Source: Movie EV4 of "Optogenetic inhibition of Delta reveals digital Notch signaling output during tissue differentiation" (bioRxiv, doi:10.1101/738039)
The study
The authors replaced the Notch ligand Delta in Drosophila with a version carrying the light-sensitive CRY2 tag (Delta::CRY2), made to perturb Notch signalling with blue light. They use it in early embryos to study how Notch input relates to transcription of its target gene sim, which marks the mesectoderm, a single row of cells on each side of the mesoderm.

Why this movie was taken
It is one of a series in which signalling was allowed for different times from the onset of cycle 14 before blue-light activation began; here, 20 min. The condition is not printed in the frames and comes from the caption. The embryo carries Delta::CRY2, MCP-GFP and a sim-MS2 reporter. MCP-GFP (grey) binds new sim-MS2 RNA, so bright spots mark nuclei transcribing the reporter. Single panel, ventro-lateral side; maximum projections of 63 confocal slices 0.4 µm apart, every 30 s, clock 00:00 to 07:30 (min:s). Filming started when spots were visible and ran until ventral furrow formation began. Scale bar 10 µm.

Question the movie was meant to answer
How do the number, position and brightness of sim spots behave over time in this condition?

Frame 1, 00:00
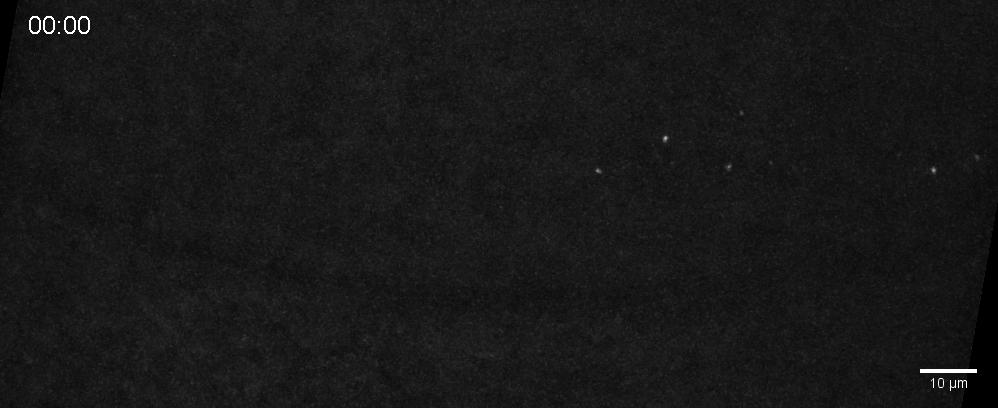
In this cycle 14 Drosophila embryo, each mesectoderm row lies along the edge of the mesoderm, where Delta on mesodermal cells engages Notch on its neighbours. From other work, cleaved Notch enters the nucleus, joins Su(H) and, together with Dorsal and Twist, switches on sim, while Snail keeps sim off in the mesoderm itself. Pulling on Notch requires Delta endocytosis, and blue light clusters Delta::CRY2, which is expected to impair its signalling. MCP-GFP binds the MS2 loops of new sim RNA, so each spot is a transcribing locus and its brightness tracks how much nascent RNA sits there. The light used to excite GFP also activates CRY2, so recording probably continues the perturbation. The test is whether 20 minutes of prior signalling is enough to establish and sustain sim transcription once Notch input falls.

At present only a few nuclei are transcribing sim. Three spots are clear and a few more are faint, in a loose band one to two cells wide, with silent stretches several cells long between them and none over roughly half the band's expected length. The unequal brightness suggests that loci carry different polymerase loads. This sparse start could reflect normal asynchronous onset or already weakened Notch input; one frame cannot separate them.

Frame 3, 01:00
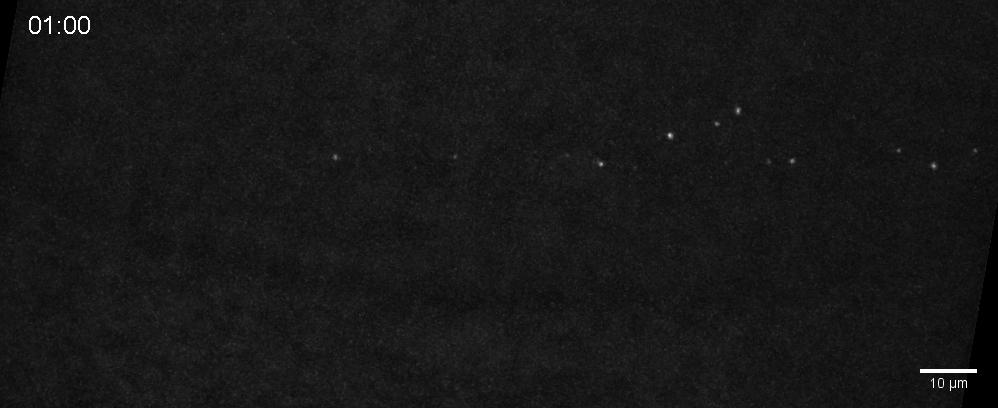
More mesectoderm nuclei are switching on sim, so Notch input during the 20 permitted minutes, or whatever input remains in the light, is still enough to start transcription. Detectable loci rise from about seven to eleven or twelve within a minute, two of them in the previously silent half of the band. Several faint loci also brighten steadily, as expected when polymerases keep loading and nascent RNA accumulates. These new starts probably draw on cleaved Notch already in the nucleus, or on incomplete block of Delta.

One locus does the opposite: clear at the start, it dims and is almost gone by 01:00, while its neighbours persist or brighten. That could be the end of a transcriptional burst or an early loss of Notch drive; its isolation favours local, nucleus-by-nucleus behaviour over a collapse across the row.

Asynchronous onset therefore explains part of the sparse start, but long gaps remain, so weakened activation is still possible.

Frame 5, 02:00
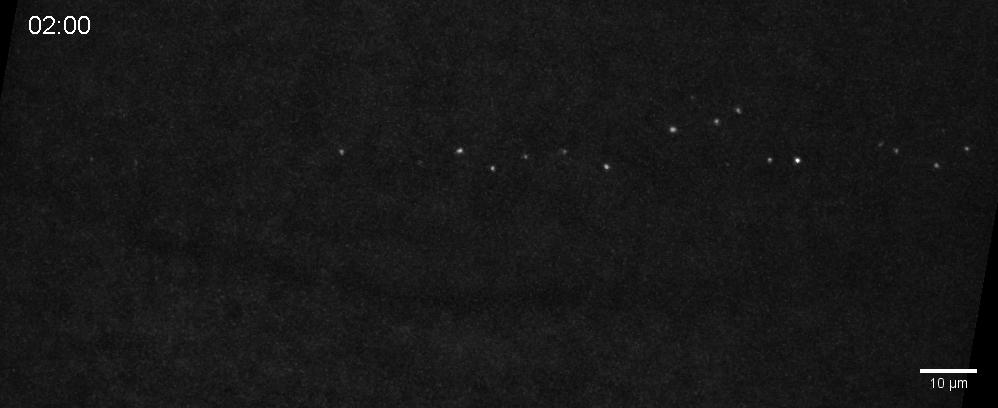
The mesectoderm is still recruiting sim-transcribing nuclei, and one stretch is becoming a continuous row. A gap about three cells long between active nuclei fills from one side: one locus appears faintly at 01:30 and strengthens by 02:00, when the next one along lights up. Five loci now sit about 6–8 µm apart, roughly one nucleus each, so probably every mesectoderm cell there is transcribing. That makes staggered onset the better explanation for this gap. In all, about 15 loci are detectable, plus a few very faint ones, including two possible starts at the still mostly silent end.

Output is not rising everywhere. One established locus becomes the brightest in the row, while two that had brightened until 01:30, one off-row locus clearly and a stronger one slightly, dim by 02:00, and a recently started one also fades after 01:30. Neighbours moving in opposite directions suggest fluctuating polymerase loading at each locus, though depth may contribute. So far, Notch input or its nuclear product still supports new starts, without a row-wide shutdown.

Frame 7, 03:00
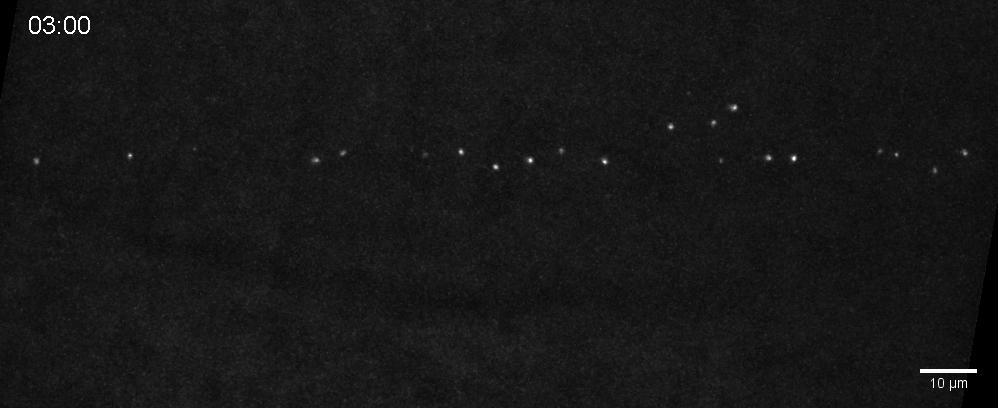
The mesectoderm continues to recruit transcribing nuclei, now mainly in the stretch that had been almost silent. One of the two possible starts there is confirmed, strengthening steadily into a clear locus by 03:00, while the other fades without establishing. Two more nuclei go from undetectable at 02:00 to clear at 03:00, probably because several polymerases load in quick succession once the gene switches on. About 20 loci are now detectable. Staggered onset thus explains more of the initial sparseness, though a roughly 30 µm stretch still holds only one very faint locus.

Established loci mostly persist. One weak locus in the continuous row brightens sharply by 02:30, whereas several at the opposite end stay dim, so output still varies between nuclei. With most loci steady or rising, the row shows no sign of losing Notch drive. Nuclear Notch produced earlier, or residual Delta activity, could sustain this; the spots cannot distinguish them.

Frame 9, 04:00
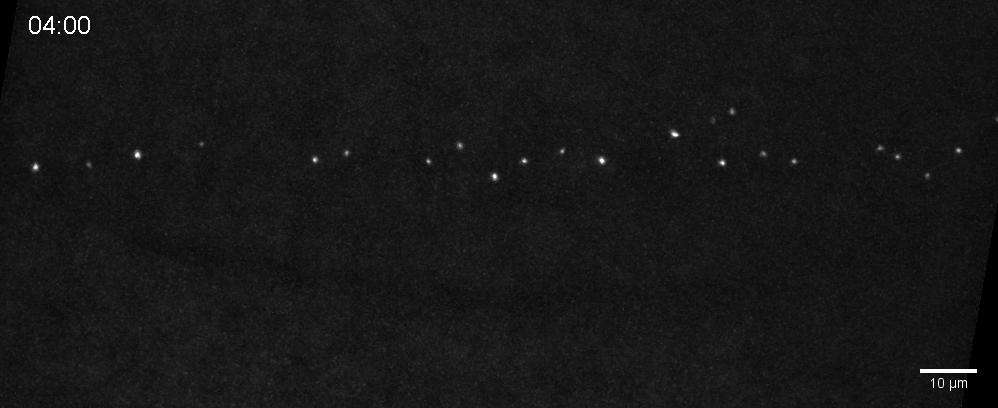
The mesectoderm row is now adding few transcribing nuclei, and most of the change is in how strongly established nuclei transcribe: the summed sim signal rises by over a third in this minute while the count settles near 22. The one clear start inside the row, between two active nuclei at the sparse end, is barely detectable at 03:30 and firmer by 04:00. It lies within about 1 µm of the possible start that flickered out after 02:00, so it is probably the same nucleus firing again. Recruitment has slowed, either because most competent nuclei are already on or because Notch input is becoming limiting.

Both flanking loci brighten, as does the weak one in the 30 µm gap, so nascent RNA is still building up at this end. Two neighbouring loci toward the other end instead lose about a third of their signal by 03:30 and stay dim. The locus beside them, the one that had almost fallen silent at 01:00, rises from faint to bright. Its early dimming was therefore a pause rather than a lasting loss of Notch drive, and such opposite changes fit independent bursts.

Of three nuclei lying off the main row, one nearly falls silent and one dims, but the third brightens, so the band is not clearly sharpening. A bright, elongated object off the row at 03:30, present in one frame only, is probably not a sim locus.

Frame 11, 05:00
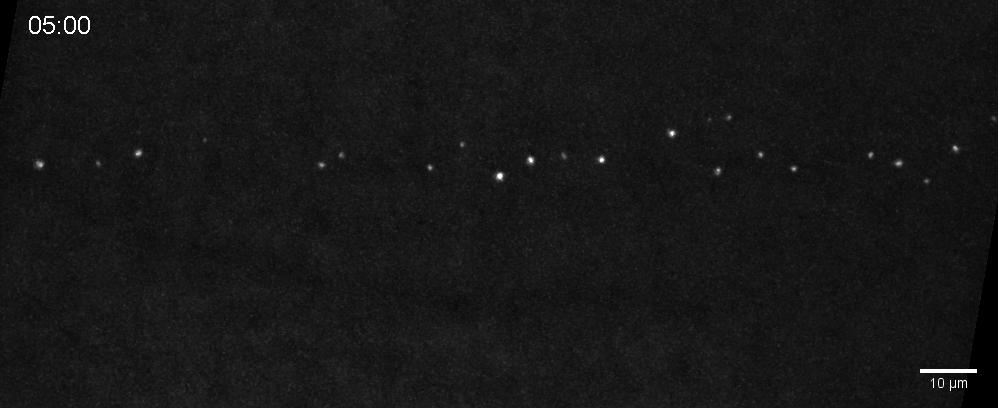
The mesectoderm has stopped recruiting transcribing nuclei for now. The same 22 or so loci remain detectable throughout this minute, with no clear new start and no complete loss. The summed sim signal, rising until now, tops out at 04:30 and slips slightly by 05:00. Staying on through several minutes of imaging light suggests that these nuclei still hold enough Notch product, or still receive some residual Delta signal.

The strength of transcription is still changing. In the continuous row, one nucleus brightens steadily and its neighbour stays among the brightest, while two others nearby fade, one of them after a brief rise at 04:30. Toward one end, several established loci weaken, as does the lone weak locus in the 30 µm gap, so its earlier rise was not sustained. More loci now dim than brighten, which could be the first sign of falling Notch drive, but bleaching or independent bursts could explain it too.

The gaps do not fill, so staggered onset explains them less well; their cells may never have reached the activation threshold. Individual loci shift by less than about 2 µm, without a shared movement that would indicate furrowing.

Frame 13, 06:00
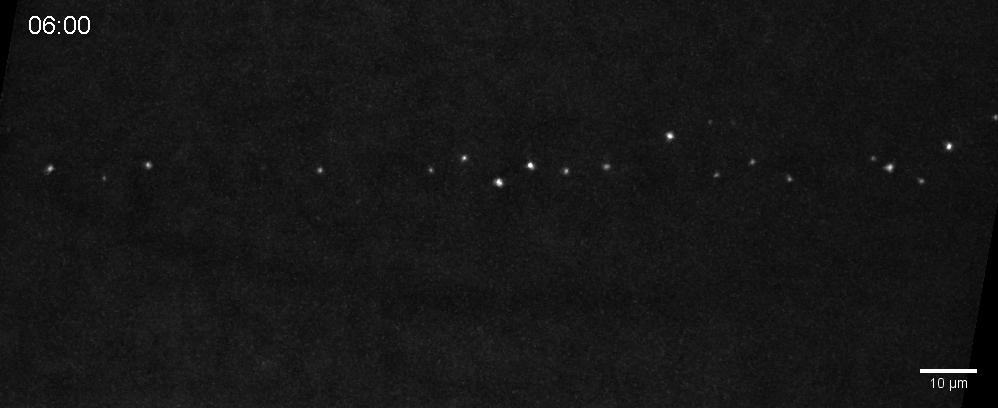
Two nuclei in the sparse part of the mesectoderm row stop detectable sim transcription, giving the first net loss: about 22 loci become about 20. One of an adjacent pair disappears by 05:30, and the lone weak locus in the 30 µm gap fades out by 06:00. No silent nucleus clearly starts, although very faint signals near the detection limit appear just off the row beside the sparse stretch.

The survivors do not decline together. In the continuous row, two weak loci brighten while a strong one loses much of its signal, and two others stay bright. Toward one end, two loci brighten as neighbours dim. This mixture argues against bleaching as the main cause of the dimming noted at 05:00. Nuclei that keep firing probably retain enough Notch input, whereas weak ones may slip below threshold; ordinary bursting could also explain both losses.

One off-row locus becomes barely detectable, narrowing the active band slightly. The row begins to shift sideways as a whole, by about 1 µm over the minute and about twice as far at the sparse end as at the other. The background pattern beside it stays in place, so this is probably early tissue movement before furrowing rather than drift.

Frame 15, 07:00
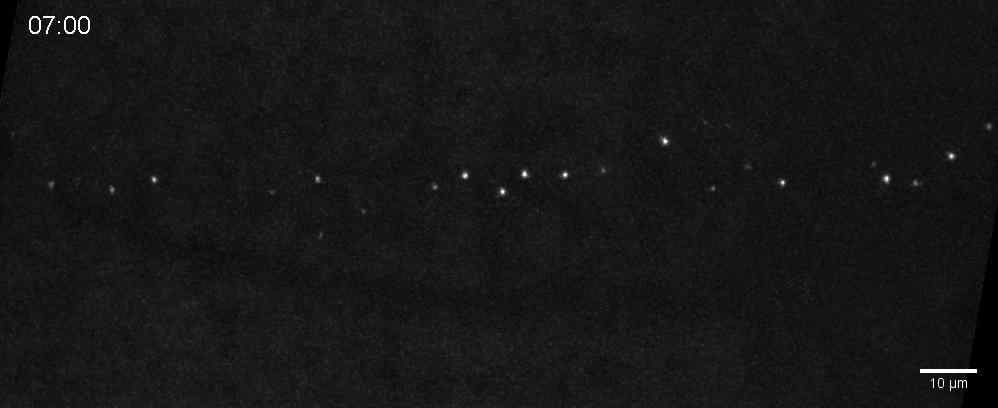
Transcription of sim is not shutting down across the mesectoderm row. The two nuclei that fell silent by 06:00 stay silent, but weak activity begins in other nuclei in and beside the sparse stretch. A new locus fires inside the 30 µm gap by 06:30 and then weakens; it lies about 11 µm from the one lost there, on the side nearer the continuous row, so it is a different nucleus. Two other weak loci, only hinted at before, become detectable next to the sparse stretch, about 5 and 10 µm off the row. Some previously silent nuclei can evidently still start late, but weakly, bringing the count to roughly 24. They may be slow responders to earlier Notch input or still receive residual Delta signal.

Among established nuclei, several brighten, including two in the continuous row, while another there fades and its formerly brightest neighbour dims; at the far sparse end one strong locus loses about half its signal. The summed signal changes little, so independent bursting explains this mixture better than a shared decline.

The row moves further, again mostly sideways, by up to about 3 µm and more at the sparse end than at the other, while the background pattern stays in place. This favours tissue movement over simple drift, possibly preparation for furrowing, though no furrow is visible.

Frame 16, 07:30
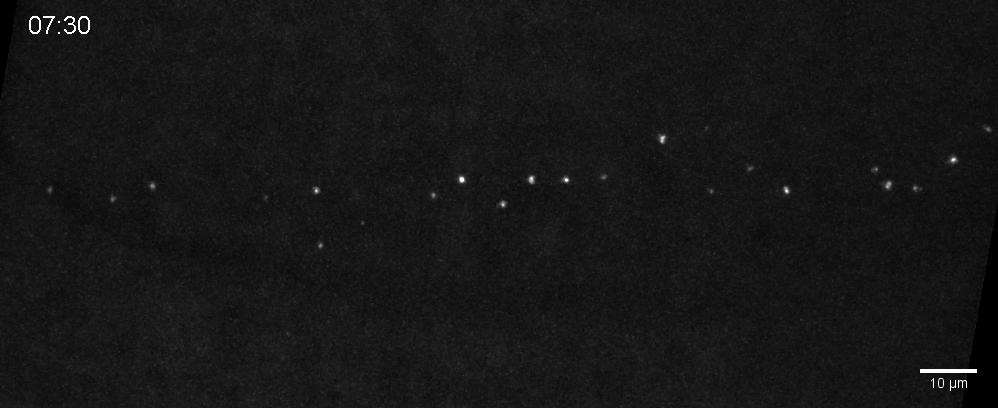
The mesectoderm row reaches the end of the recording still transcribing sim, with about 23 loci detectable and no row-wide shutdown. The late, weak loci near the sparse stretch persist, so they were not one-frame flickers: the nucleus about 10 µm off the row strengthens while the other fades. The faint late starter in the 30 µm gap also holds on. In the continuous row, one nucleus becomes the brightest as its neighbour dims, again pointing to independent polymerase loading.

Most loci move about 1–2 µm sideways in the same direction, faster at the sparse end, while the background pattern stays still. This continues the tissue movement, probably mesoderm starting to pull on its neighbours before furrowing. One pair in the continuous row separates from roughly 5 to 6.5 µm, but it was already about 6 µm apart at 06:00, so loci moving within their nuclei could explain that change.

Overall, many nuclei activate sim and keep it on through 7.5 minutes of imaging light, while wide gaps remain. Early Notch input therefore seems sufficient in some cells but not others, though without an unperturbed embryo here, the gaps cannot be firmly blamed on reduced signalling.

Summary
In the mesectoderm, Delta from the mesoderm activates Notch, whose cleaved fragment works with Su(H), Dorsal and Twist to switch on sim, as known from other work. Blue light clusters Delta::CRY2 and should weaken this input. Each MCP-GFP spot marks nascent sim-MS2 RNA. At 00:00 about seven loci were detectable, nearly all in one half of the row. New nuclei started quickly, giving about 15 clear loci by 02:00 and 20 to 22 by 03:00, when transcription had spread through the other half and one stretch was nearly continuous. Recruitment then stalled, while established loci kept brightening until 04:30. Two nuclei fell silent by 06:00 and stayed silent; a few other nuclei started weakly from about 06:30, leaving about 23 loci at 07:30. Individual loci brightened and dimmed independently, as expected from bursts of polymerase loading, and one that nearly vanished at 01:00 was bright again by 04:00. From about 05:00 the row shifted sideways unevenly against a still background, probably as the mesoderm began to deform, though no furrow was visible. Stored nuclear Notch or residual Delta activity could have sustained transcription.

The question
The number of sim loci roughly triples between 00:00 and 03:00, then stays at about 20 to 24 until 07:30. They form mainly one row, with a few off-row nuclei and gaps that persist, including a roughly 30 µm stretch in which two different nuclei fire weakly, one after the other. Brightness varies between nuclei and over time. Mean signal per locus about doubles by 04:00; the summed signal rises roughly eightfold to a peak at 04:30, falls by nearly a fifth by 05:30 and then holds nearly level, so there is no row-wide shutdown (compare 04:30, 06:00 and 07:30). Neighbours often change in opposite directions. The movie describes this condition clearly, but answers only partly what 20 minutes of signalling achieves. It suggests that sim activation is sustained but incomplete. Other embryos of the series (Movies EV2, EV3, EV5 and EV6, conditions not stated here) also start with only 6 to 8 loci, so the sparse start is not special to this one. In the densest, EV2, the count keeps climbing past 30 after 10 minutes, longer than this recording lasts. Without a matched control of known condition, the gaps cannot be attributed to reduced Notch.

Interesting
First, activation is staggered along the row: one half fires at 00:00 and the other between 00:30 and 03:00, the far sparse end last. In wild-type embryos, mesectoderm nuclei switch on sim reporters within about 10 minutes of one another and then sustain them (PMC6706658), so this spread may be normal. Graded Notch input or unequal dorsoventral factors could also contribute; uneven depth is possible. Confidence is moderate. Mapping onset times in several embryos, with and without photoactivation, would test it.

Second, a locus about 10 µm off the row, perhaps hinted at from 05:30, becomes detectable by 06:30 and strengthens by 07:30, on the side toward which the row moves. If that side is ventral, this could be a mesodermal nucleus escaping Snail, or a mesectoderm nucleus displaced by tissue movement. EV2 also gains off-row loci late, so this need not come from light. Confidence is low. Membrane and Snail markers would identify the cell.

Third, some bright loci look elongated or double, for example one off-row locus at 04:00 and 07:30 and one in the row at 06:30 and 07:30. They could be replicated sister chromatids transcribing together, although movement during the stack could cause this. Confidence is low. Faster, higher-resolution imaging with a DNA-locus tag would distinguish them.

